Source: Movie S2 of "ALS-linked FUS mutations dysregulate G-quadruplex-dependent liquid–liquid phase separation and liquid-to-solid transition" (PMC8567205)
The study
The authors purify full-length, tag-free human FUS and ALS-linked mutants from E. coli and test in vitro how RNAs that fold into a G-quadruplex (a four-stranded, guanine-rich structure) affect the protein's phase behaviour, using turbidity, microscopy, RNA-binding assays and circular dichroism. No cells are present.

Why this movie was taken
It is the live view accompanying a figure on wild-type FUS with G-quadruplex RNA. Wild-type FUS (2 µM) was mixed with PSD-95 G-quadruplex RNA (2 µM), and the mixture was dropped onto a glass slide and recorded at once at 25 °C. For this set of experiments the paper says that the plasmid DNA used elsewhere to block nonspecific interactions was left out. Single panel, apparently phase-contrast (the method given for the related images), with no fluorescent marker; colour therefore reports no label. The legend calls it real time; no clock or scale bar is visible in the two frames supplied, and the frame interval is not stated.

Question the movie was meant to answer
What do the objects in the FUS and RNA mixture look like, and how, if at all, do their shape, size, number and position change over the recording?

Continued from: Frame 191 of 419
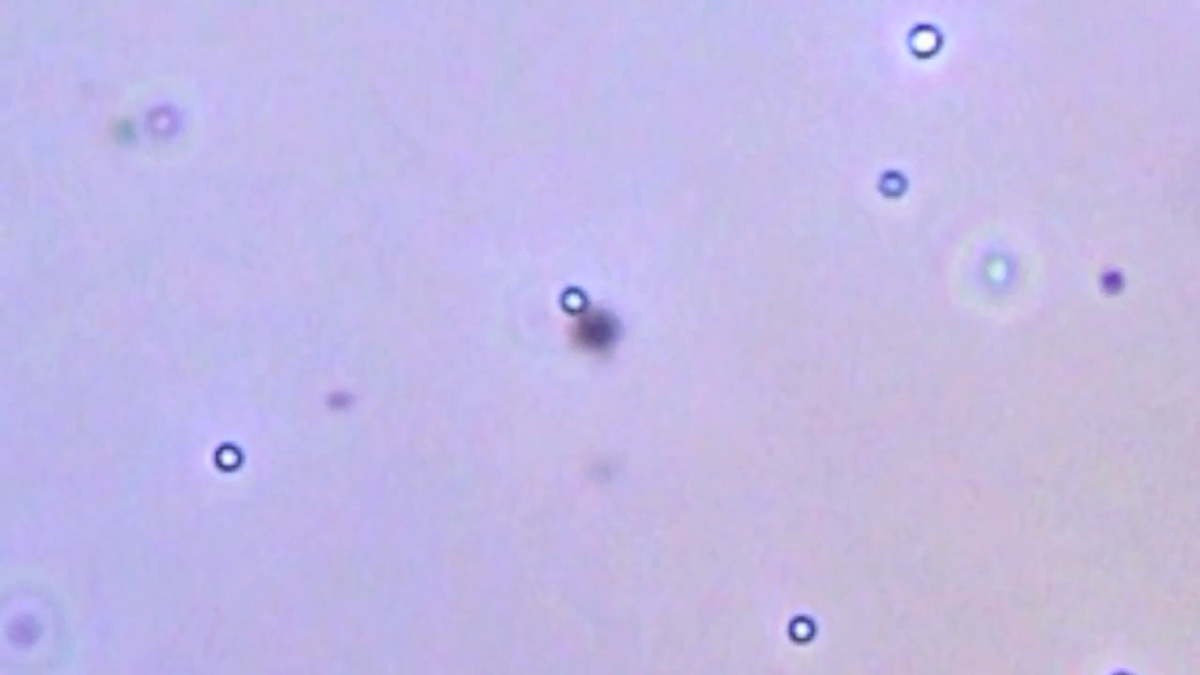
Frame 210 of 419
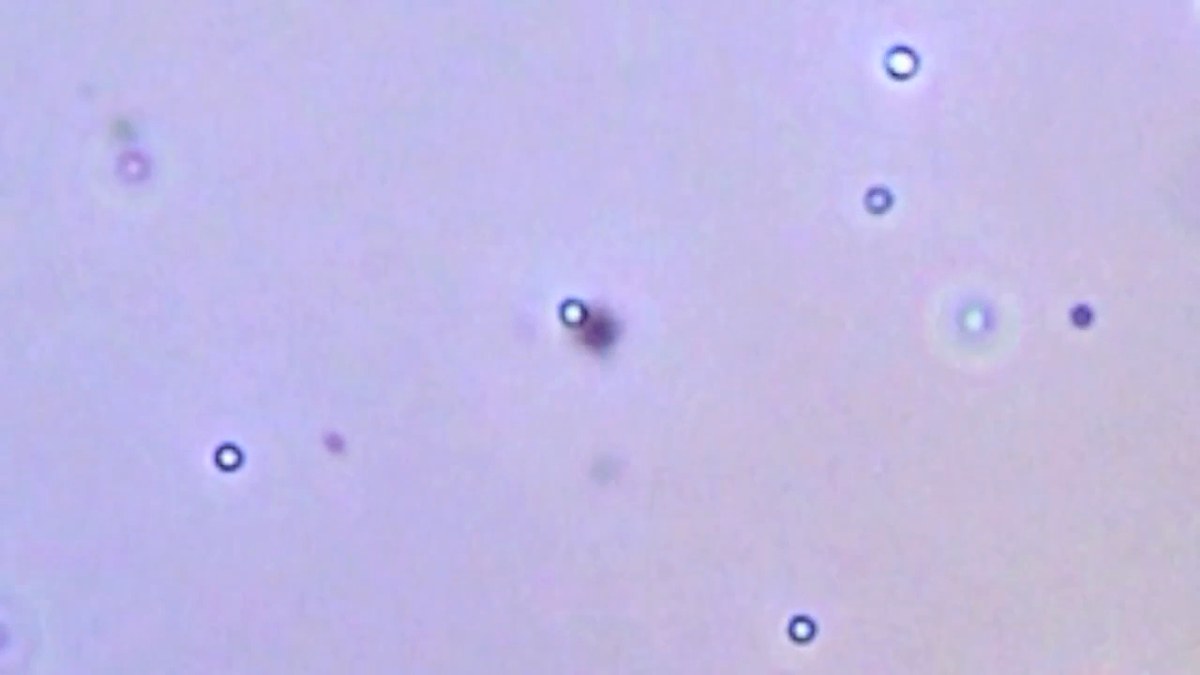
The FUS-RNA bodies drift on without joining, and several again lengthened briefly and then regained rounder outlines, while both adhered rings stayed round. That pattern fits smear of moving bodies rather than simultaneous deformation. The small body's tilt again roughly matched its local path as it veered, so its shape gives no good evidence for an irregular particle or joined pair.

The faint ring near the edge passed a fixed grey spot and separated intact without displacing it, which suggests that the spot is debris, dirt or a deposit at another depth. The ring at the dark body slid down by nearly half its width, with the drift, and overlaps more without losing its rim.

The haloed and dark free bodies travelled farther than the sharp rings, consistent with depth-dependent flow. Bodies leaving the field account for the loss in number. No fusion has tested fluidity.

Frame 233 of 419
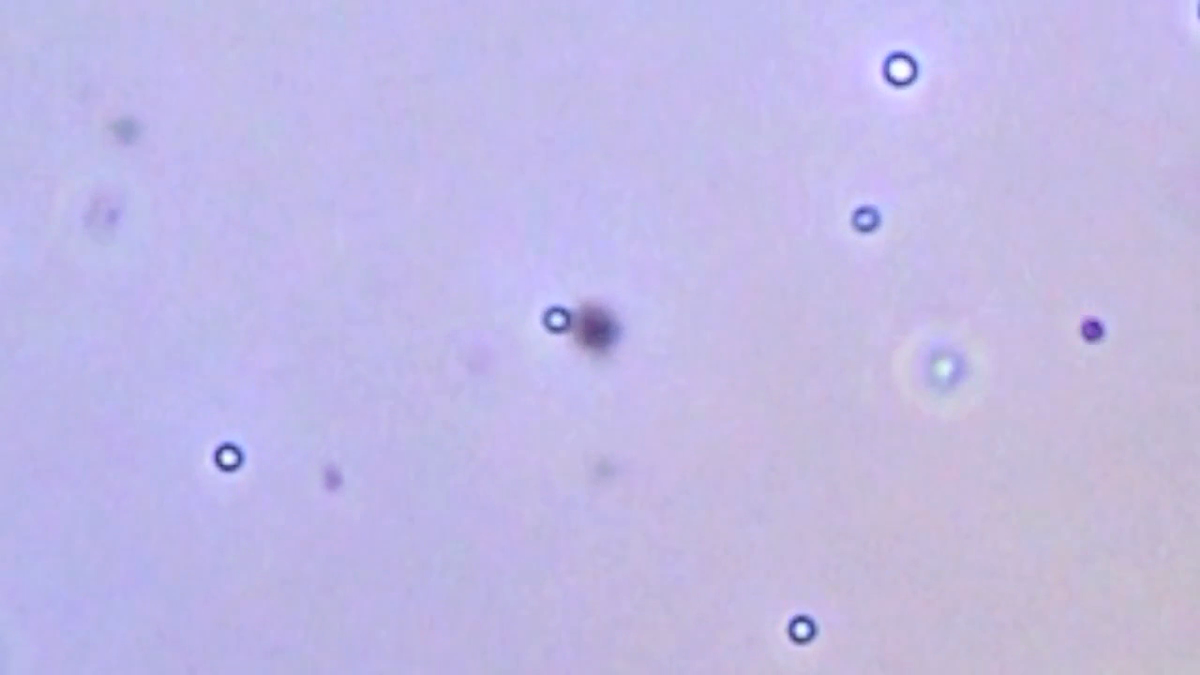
The ring beside the dark body has shifted out to its side, so the two FUS-RNA bodies now abut rather than overlap. It slid sideways by about half its width or a little more, in the direction most free bodies are drifting, and I cannot trace a firm bridge. It briefly looked squashed, but it is round now. The dark body stayed put and shows a rounder outline where the ring had covered it, so nothing has merged yet. Still, the ring has travelled round from the dark body's top to its side at close range while other sharp free rings moved several widths. A weak, rolling contact could hold it there; slow flow near the glass is the alternative.

The faintest and most haloed bodies travelled about two widths or more, while one sharp ring moved less than one width and another only about a quarter. The compact dark free body moved less than a width and veered sideways against the rest, so it no longer fits my grouping with the fast bodies. Brownian motion or local flow could explain this. The haloed body's core tilted along its path, then became rounder, again favouring smear.

Both adhered rings remain fixed, and none has clearly grown.

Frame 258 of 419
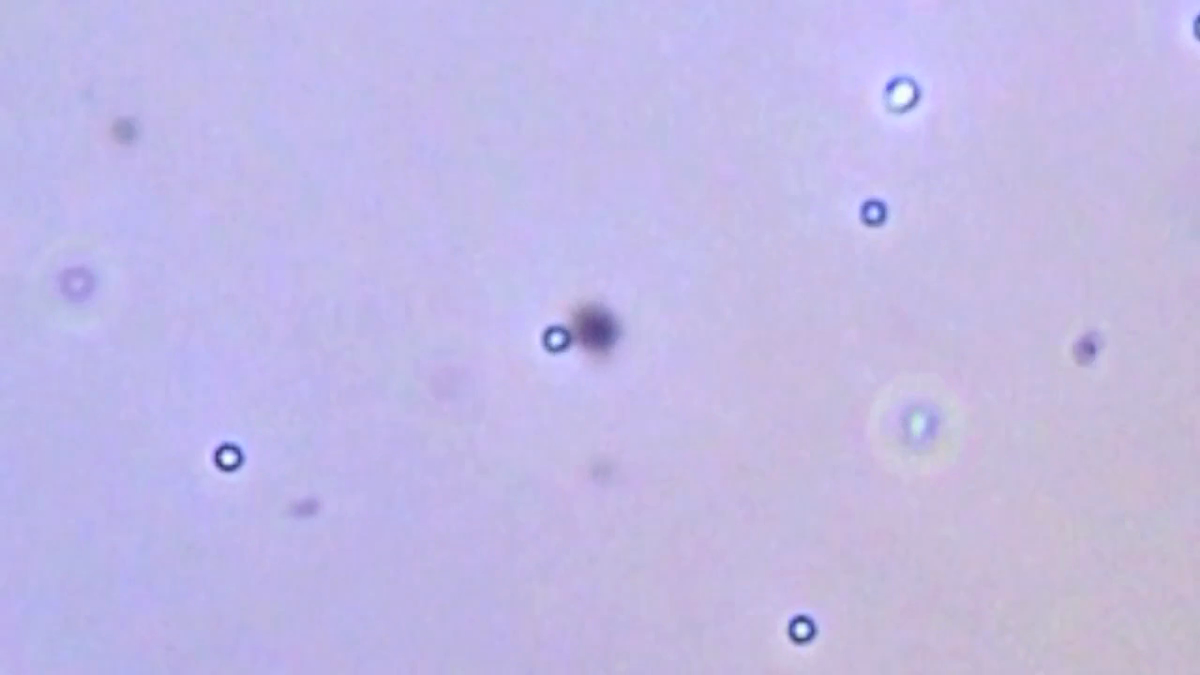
The drop still carries the FUS-RNA bodies along, while the ring beside the dark body keeps curving round its edge. It moved down the field, with the drift, by about two-thirds of its width and stayed round, but its distance from the dark body's centre hardly changed. A body merely passing at another depth would be expected to draw away, so rolling in weak contact is at least as likely. No clear bridge is visible, and the dark body neither moved nor changed shape.

The compact dark free body suddenly became paler and stretched, while the small faint one lengthened sideways. Each stretch lies along that body's latest step, down and sideways for the first and almost purely sideways for the second. Image smear therefore explains them better than tumbling, deformation or dissolution, though a focus change may add to the paling.

The faint body at one side travelled more than two widths and sharpened into a ring, probably by changing depth. One sharp ring crept upward against the drift by about a third of its width, consistent with Brownian motion. Both adhered rings stayed fixed. No fusion occurred, so fluidity remains untested.

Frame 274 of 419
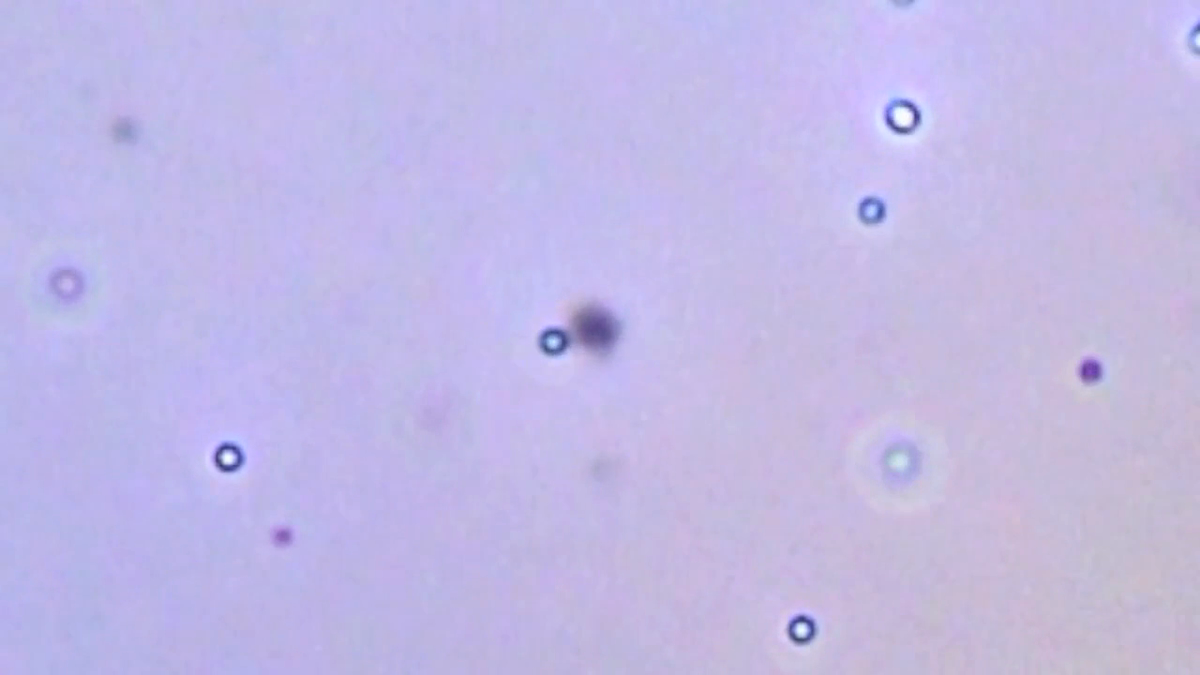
The ring beside the dark body has come to rest, and its bright centre is starting to dim. It moved less than a tenth of its width in the latter part of this interval, after creeping round the dark body for many frames, so it has probably attached, to the dark body, the glass or both. A focus change could dim it, but the two rings already stuck to the glass keep their bright centres. The narrow strip between the ring and the dark body is darker than buffer, though blur from the dark body alone could do this.

The other FUS-RNA bodies keep their integrity as they drift. The compact dark free body, which had become pale and stretched, is round and dark again after moving about one width down the field. This rapid recovery rules against dissolution and supports image smear, perhaps with a focus change. The small faint body likewise returned to nearly round, and the haloed body's core tilted along its path before rounding.

One free sharp ring barely moved, while the bright ring above it travelled about two-thirds of its width. The faint ring that recently sharpened moved only about a third of its width, as expected if it has sunk into slower fluid; a local change in flow is also possible.

Both adhered rings stayed fixed, and a new body is entering by drift.

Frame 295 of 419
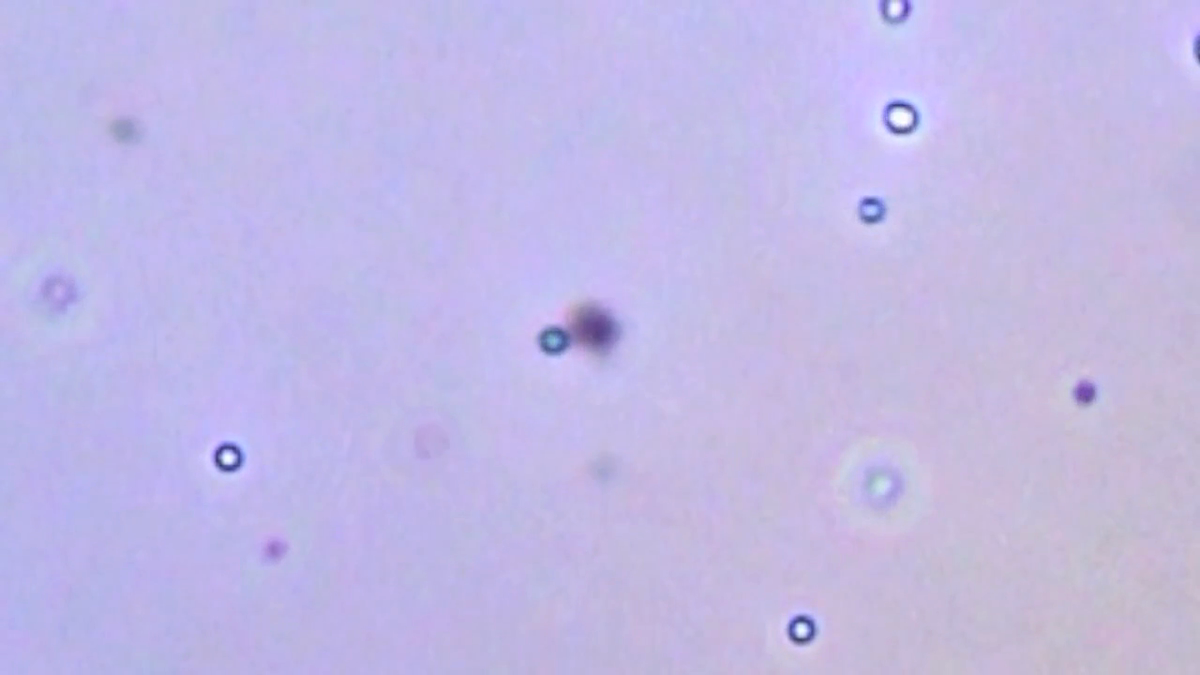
The ring resting against the dark body is changing in place: its centre has gone from brighter than the buffer to darker, and its rim has thickened. It had acted as a small lens, so it is losing that lens-like, rounded profile or becoming filled with denser, more strongly scattering material. Simple defocus is a poor explanation, because the ring has not moved and both rings stuck to the glass keep bright centres. The strip between it and the dark body has also deepened. A droplet that has touched an aggregate and begun to wet or harden against it would look like this, but transmitted light reports neither fluidity nor composition.

The two sharp free rings hardly moved, while the compact dark body and the faintest body travelled about one width down the field and the haloed body nearly one. This supports a flow that weakens near the glass. The free rings look very slightly flattened although they had scarcely moved, which compression could cause.

One ring has drifted further into view, while the body cut off at the side now shows less of itself, so the count still reflects transport. No free body has fused or clearly grown.

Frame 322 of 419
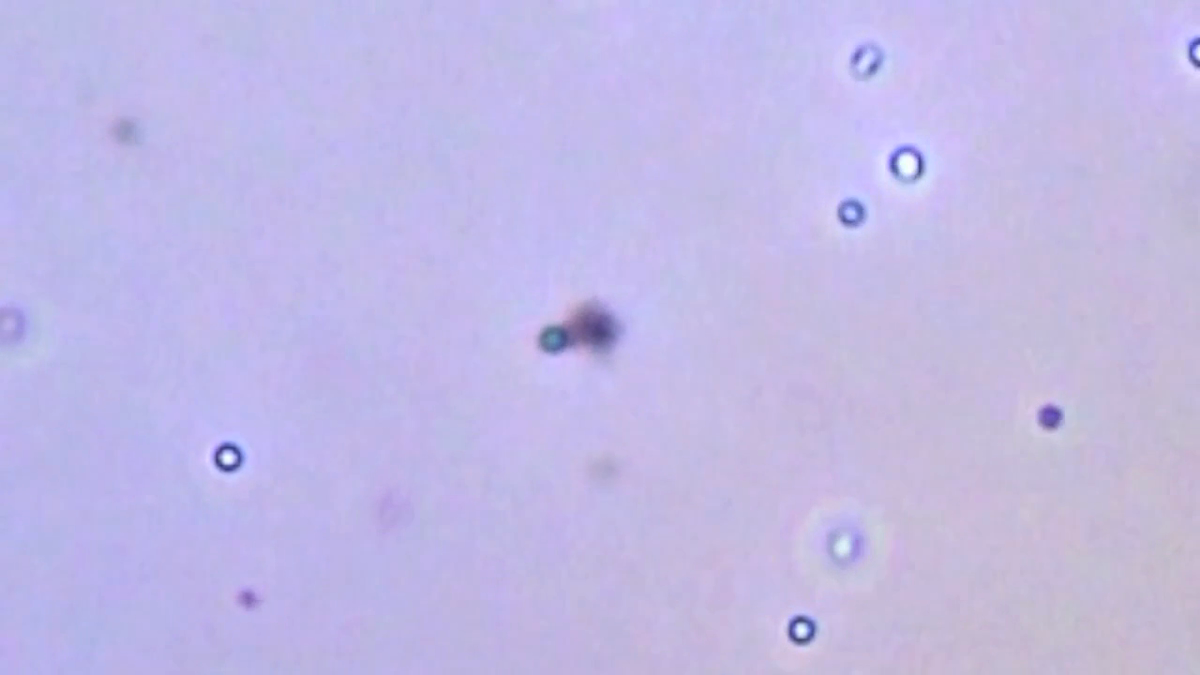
The ring against the dark body goes on darkening and is becoming joined to it. It has not moved, but its centre is now nearly as dark as its rim, and the strip between the two bodies has deepened to about four-fifths of the dark body's own darkness. A neck is forming, so this is the first contact in the movie that looks lasting. A droplet merging with, or hardening onto, an aggregate fits best. Blur from a sinking droplet is less likely, because it holds its place and both rings on the glass stay sharp and bright. The pair has not rounded up, as two freely flowing liquids should.

The two sharp free rings that had paused are moving again, so they had not stuck. The larger, bright one travelled more than one width down the field and the smaller about three-quarters of a width sideways, which shortened the distance between them. A clear gap remains, so this is transport so far, not evidence of attraction.

The faint bodies still travelled farthest, about two widths or more. The flattened bright ring is round again, and the newly entered ring looks stretched roughly along its path, probably smear.

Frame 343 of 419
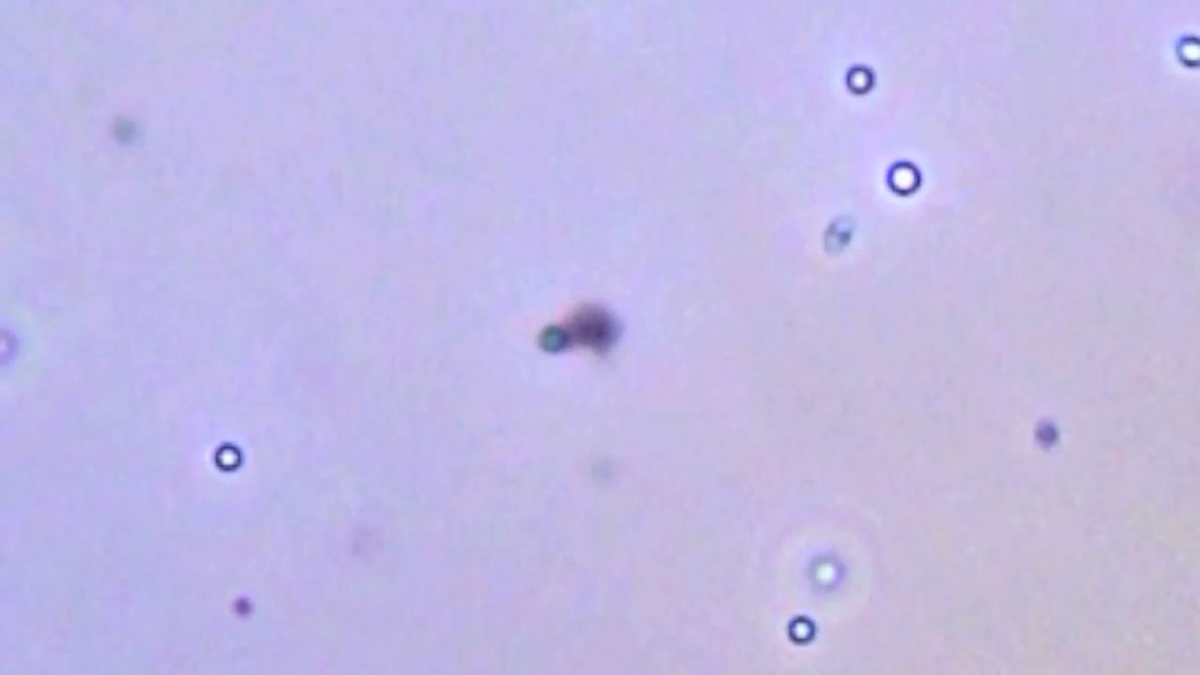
The ring and the dark body now share one outline, joined by a dark neck. The ring has lost its bright centre, which is almost uniformly dark, and it is as still as the two rings on the glass while free bodies move on. The dark body has therefore gained a lobe and become a larger, lopsided aggregate. Two flowing droplets of this size should relax toward one sphere, so the persistent lobe suggests that at least one partner is solid, gel-like or pinned to the glass. The movie cannot say which.

The two free rings that had drawn together are parting again, so attraction between them gains no support. The smaller moved about one width, down and sideways, while the bright one sank less than half its width, widening the gap. The smaller ring abruptly became pale, broken and stretched along its path; as the similarly broken ring above has just become round again, smear or compression, perhaps with a focus change, is likelier than break-up.

The haloed body moved about one width toward a stuck ring, but a gap remains, and its core has rounded. The faintest body again travelled farthest. The compact dark body paled as it had before, so dissolution is unlikely.

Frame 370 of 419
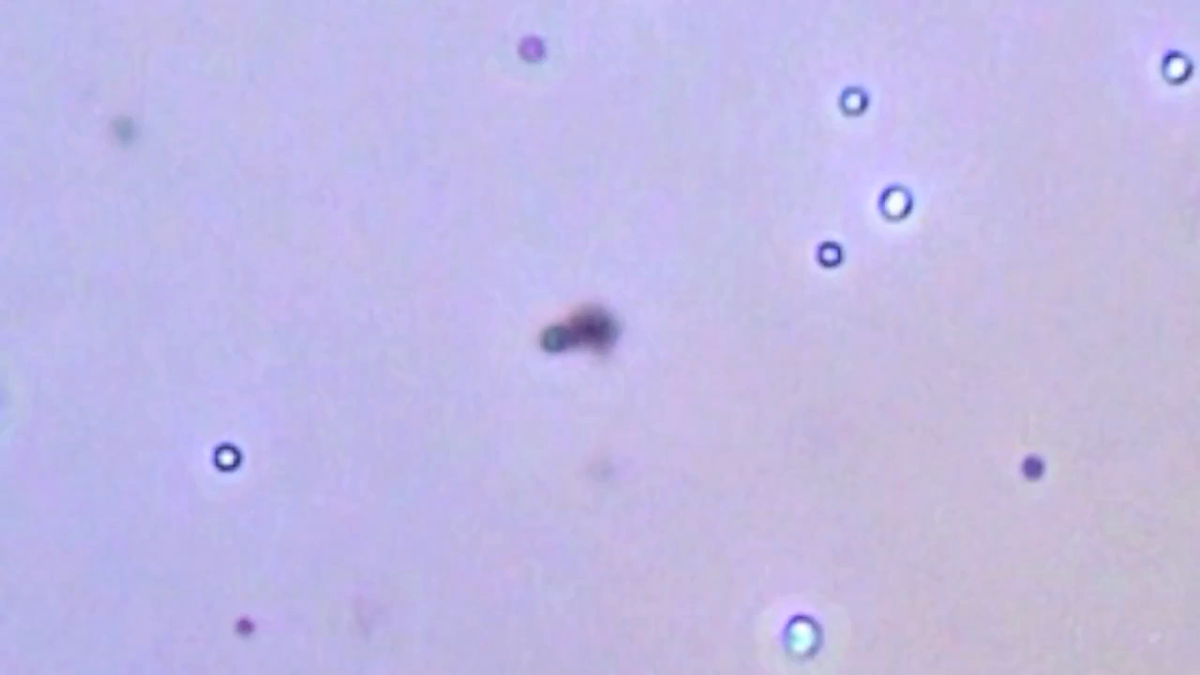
The dark body and its attached ring remain one aggregate: the neck is now almost as dark as the dark body itself, and the lobe has neither moved nor rounded into it.

A second pair of FUS-RNA bodies now shares one outline, but here passage is likelier than fusion. The drifting haloed body travelled about two core widths and reached the stuck ring. At first the ring's rim stayed complete beside the haloed core, then the two gave one larger, bright oval with no separate rims that I can trace. Coalescence of liquid droplets would produce a single body. However, the haloed body was out of focus, so it may simply be passing over the stuck ring, with the two adding their lensing. The bright core has shifted from one side of the ring to the other, with the drift, which favours passage.

The broken ring is compact and round again, confirming that it had not come apart. The three upper free rings moved together by roughly a width, keeping their spacing, as expected in a shared flow. A new dark body has drifted in.

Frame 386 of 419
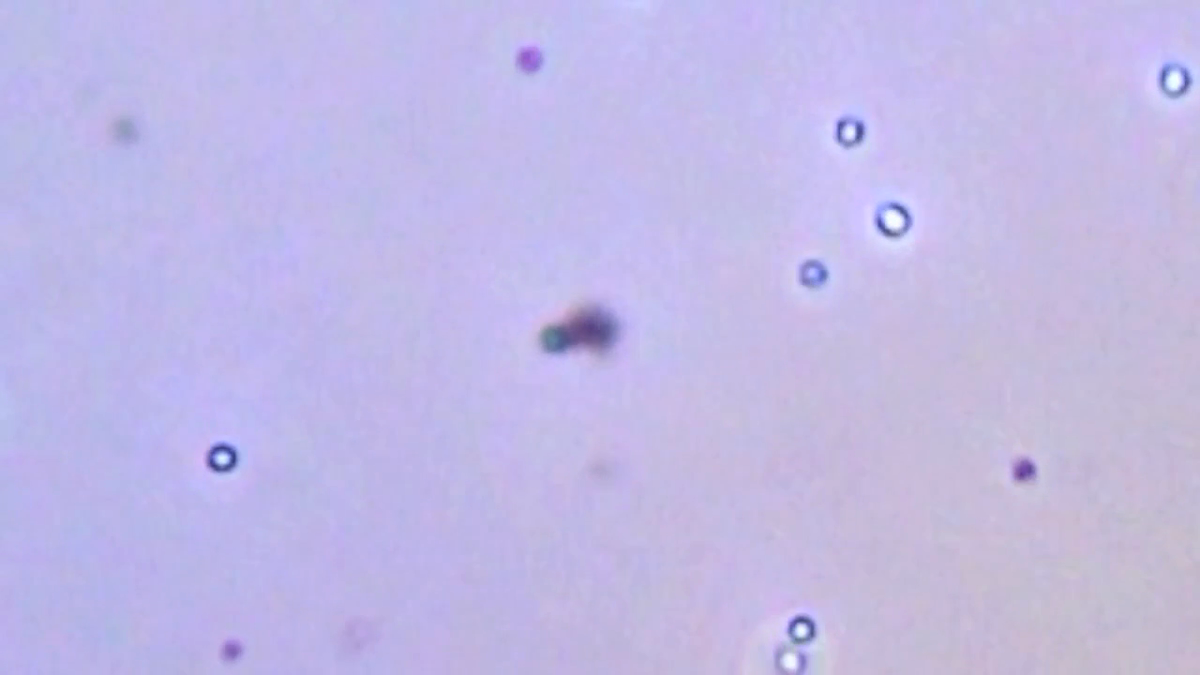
The apparent fusion at the stuck ring was a passage: the haloed FUS-RNA body has come out on the far side, and two separate rims can be traced again. The core moved about one width down the field, with the drift, while the ring stayed in place with its original size and round outline. Liquid droplets that had coalesced would not come apart into the same two bodies, so this rules out fusion there. Overlap at different depths fits best, since the passing body is still out of focus and its halo surrounds the ring.

The formerly slow ring, motionless on the glass for most of the movie, has begun to change. It slipped sideways by about a fifth of its width, and its bright centre has dimmed by about a third. The ring beside the dark body also came to rest and dimmed, so this may be the start of the same process. No other body touches it, so contact with an aggregate may not be needed.

The joined ring and dark body did not move or round up. Two upper free rings briefly looked broken and are whole again, another image artefact. The topmost moved about one width, the bright one only half, so Brownian motion or local flow is changing their spacing.

